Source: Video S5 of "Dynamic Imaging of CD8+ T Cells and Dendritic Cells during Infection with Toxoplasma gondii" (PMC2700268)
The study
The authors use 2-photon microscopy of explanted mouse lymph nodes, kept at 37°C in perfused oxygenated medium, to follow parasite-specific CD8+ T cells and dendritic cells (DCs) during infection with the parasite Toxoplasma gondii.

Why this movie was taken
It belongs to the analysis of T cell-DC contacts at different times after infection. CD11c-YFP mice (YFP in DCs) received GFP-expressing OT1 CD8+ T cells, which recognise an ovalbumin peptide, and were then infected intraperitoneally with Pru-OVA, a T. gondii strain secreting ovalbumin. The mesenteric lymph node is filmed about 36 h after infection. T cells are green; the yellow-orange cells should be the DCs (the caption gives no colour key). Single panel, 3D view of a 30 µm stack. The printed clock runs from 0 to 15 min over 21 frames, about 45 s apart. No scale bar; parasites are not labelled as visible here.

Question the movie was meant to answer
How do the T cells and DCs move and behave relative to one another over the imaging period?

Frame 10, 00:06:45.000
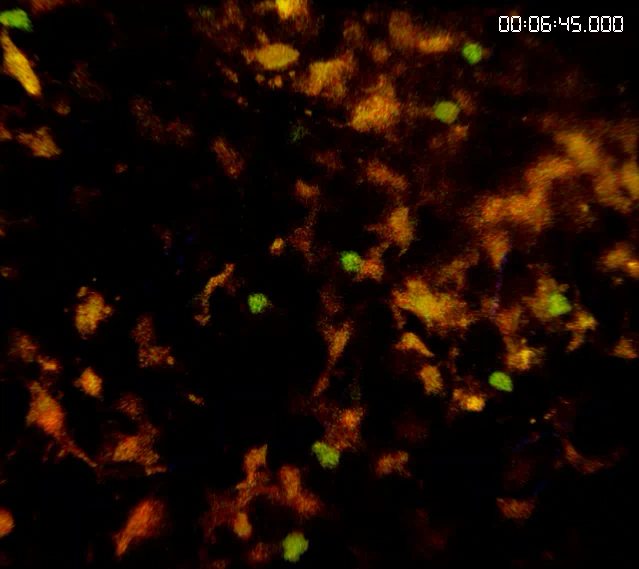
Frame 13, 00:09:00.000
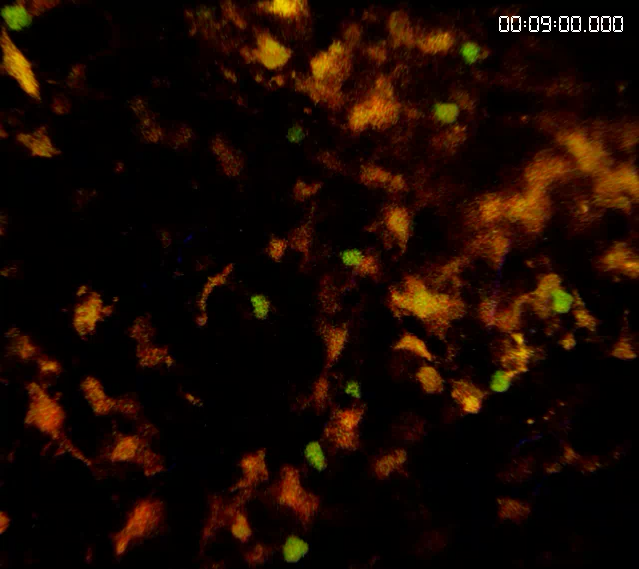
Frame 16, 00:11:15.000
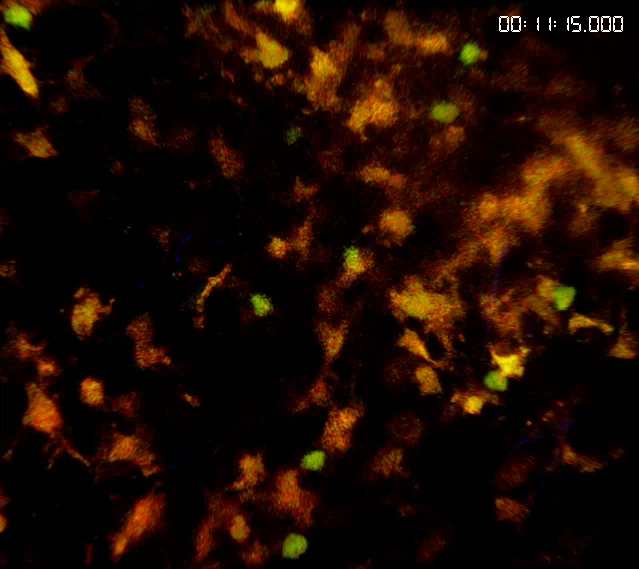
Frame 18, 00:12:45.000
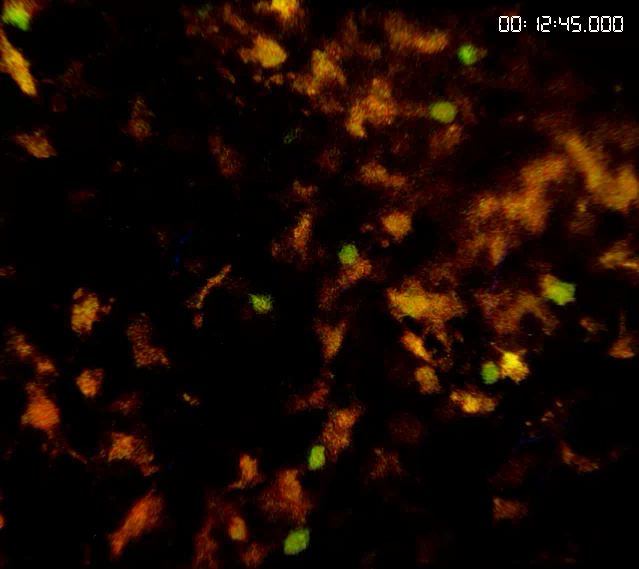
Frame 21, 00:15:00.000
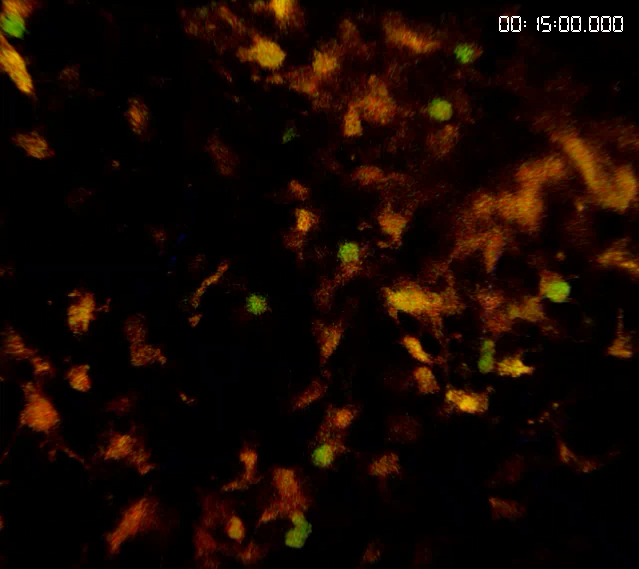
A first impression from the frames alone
A DC goes through a full reach, grip, contract and release cycle on a nearly stationary T cell. Seen: a loose, branched, bright DC appears above the T cell from frame 8. It reaches the cell around frame 13, condenses into a compact bright star pressed on it in frames 15-17, is being released by frame 18 and is clearly separate by frame 19. The T cell hardly travels until it is released. Known: DCs extend and retract processes constitutively. Inference: contraction at the time of contact could be a response to the T cell, so the DC may set how long this contact lasts. This is one event, and the DC may partly be moving up or down in the stack.

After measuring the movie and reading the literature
Dendritic cell touches, compacts, then parts from T cell
In one event in an infected lymph node, a branched dendritic cell moves onto a nearly still T cell, gathers into a bright compact body while touching it for about five minutes, and stays compact as the two part; most similar-sized brightening events in the movie (7 of 9) happen away from any labelled T cell, so a response to the T cell is not shown.

First, what could not be tested. Whether the T cell causes the DC to contract needs DC volume per z-slice and many touched and untouched DCs aligned to contact. This rendered movie gives neither, and the finding is one event.

What is seen is real. A T cell loses a dim DC below it by about frame 8. A bright, branched DC appears above; the gap closes from about 24 px in frame 7 to touching in frames 11-12, and the cells part in frames 18-19 (images). During roughly five minutes of contact the DC's dim veils shorten and it becomes a compact bright star.

Three details change the story. The compact state does not reverse at release: core solidity rises from 0.64 in frame 15 to 0.92 in frame 19, after separation, so there is no closed 'contract and release' cycle. The T cell speeds up in frames 16-18 while still touched, then elongates and takes its largest step at frame 19; since the DC core moves the other way, which cell ends the contact is unknown. A second DC at lower left also touches the T cell in frames 14-15 and is gone by frame 17.

Is it true contraction? From frame 15 to 20 segmented area falls about 41% and summed brightness about 24%, favouring gathering in. Against this, a fixed-box sum fluctuates widely, solidity at a lower threshold is unsteady, and the sum doubles in frames 9-14, so depth change contributes. Flicker of 16-18% flatters frames 15-16, but the core remains bright in frames 17-20.

Is it a response to the T cell? The available proxy speaks against it: 7 of 9 local brightening events in this movie lie at least 33 px from any labelled T cell, and one ties with the focal event (a check shows it becoming compact). Video S2 shows DC arms extending and retracting with no labelled T cells. The proxy is weak: brightening is not condensation, and host T cells are unlabelled.

The source paper reports contact durations only; its 36 h histogram peaks near 6 minutes, so this contact is typical. The nearest paper opened, PMC5404712, describes a DC contraction phase lasting minutes on bilayers. Reviews already describe DC cytoskeletal control of contact time.

Verdict: one real event, best read as ordinary DC remodelling during a short contact (about 65%). T-cell-triggered contraction is possible (about 12%) but unsupported.

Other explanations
1. T-cell-triggered DC contraction that helps set contact length (first reader), about 12%. For: compaction follows first touch by 3-5 frames; DC contraction lasting minutes is reported in vitro (PMC5404712). Against: 7 of 9 brightening events are away from labelled T cells; the compact state outlasts contact; n = 1.
2. Vertical movement or a depth change as the main cause, about 18%. For: the DC's sum doubles in frames 9-14; the fixed-box sum is not conserved; the T cell dims as it leaves. Against: area falls more than the sum in frames 15-20, and dim veils visibly shorten toward the star in frames 15-18.
3. Display artefact alone, about 5%. For: +16-18% flicker in frames 15-16. Against: the bright compact core persists in frames 17-20.
T-cell-led release is compatible with the best explanation: the T cell speeds up in frames 16-18 while still touched, then elongates. It is not proven, because the DC core also shifts about 10 px the other way.

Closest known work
PMC5404712 (nearest; passages opened): DCs forming synapses on lipid bilayers show a spiked contraction phase lasting several minutes, later replaced by a rounded contact. Same: minutes-long contraction on the DC side. Differs: in vitro on a bilayer, not a T cell in a node. Left as new here: only one lymph-node example, with cause untested.
PMC2700268 (source, opened): same contact times, no DC shape dynamics.
PMC4780025 (review, passages opened): DC veils are dynamic and change as a T cell approaches; two-photon work shows shorter contacts of WASp-null DCs with CD8 T cells. DC cytoskeletal control of contact time is therefore published.
PMC8366227 (review, passages opened): cites Leithner 2021, whose title states that DC actin controls contact duration, and Xu 2014 on longer contacts of Myo9b-deficient DCs. Leithner 2021 (PMC7863705) could not be opened.
PMC3084237 (search abstract only): T cells often make sequential contacts with several DCs.

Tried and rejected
Drift or spliced frames as cause: drift is smooth, and landmark windows give similar drift, so drift does not create the approach. Fixed-box YFP sum: confounded by cell movement and the T cell mask, and it does not support conservation. Gap at threshold 70: unreliable in most frames, as rim pixels read 1 px. Video S6 T cell distances: mask flickers, so distances are not used; Video S6 and S2 rises are not counted as condensations. Speeds in µm not given, since there is no scale bar.

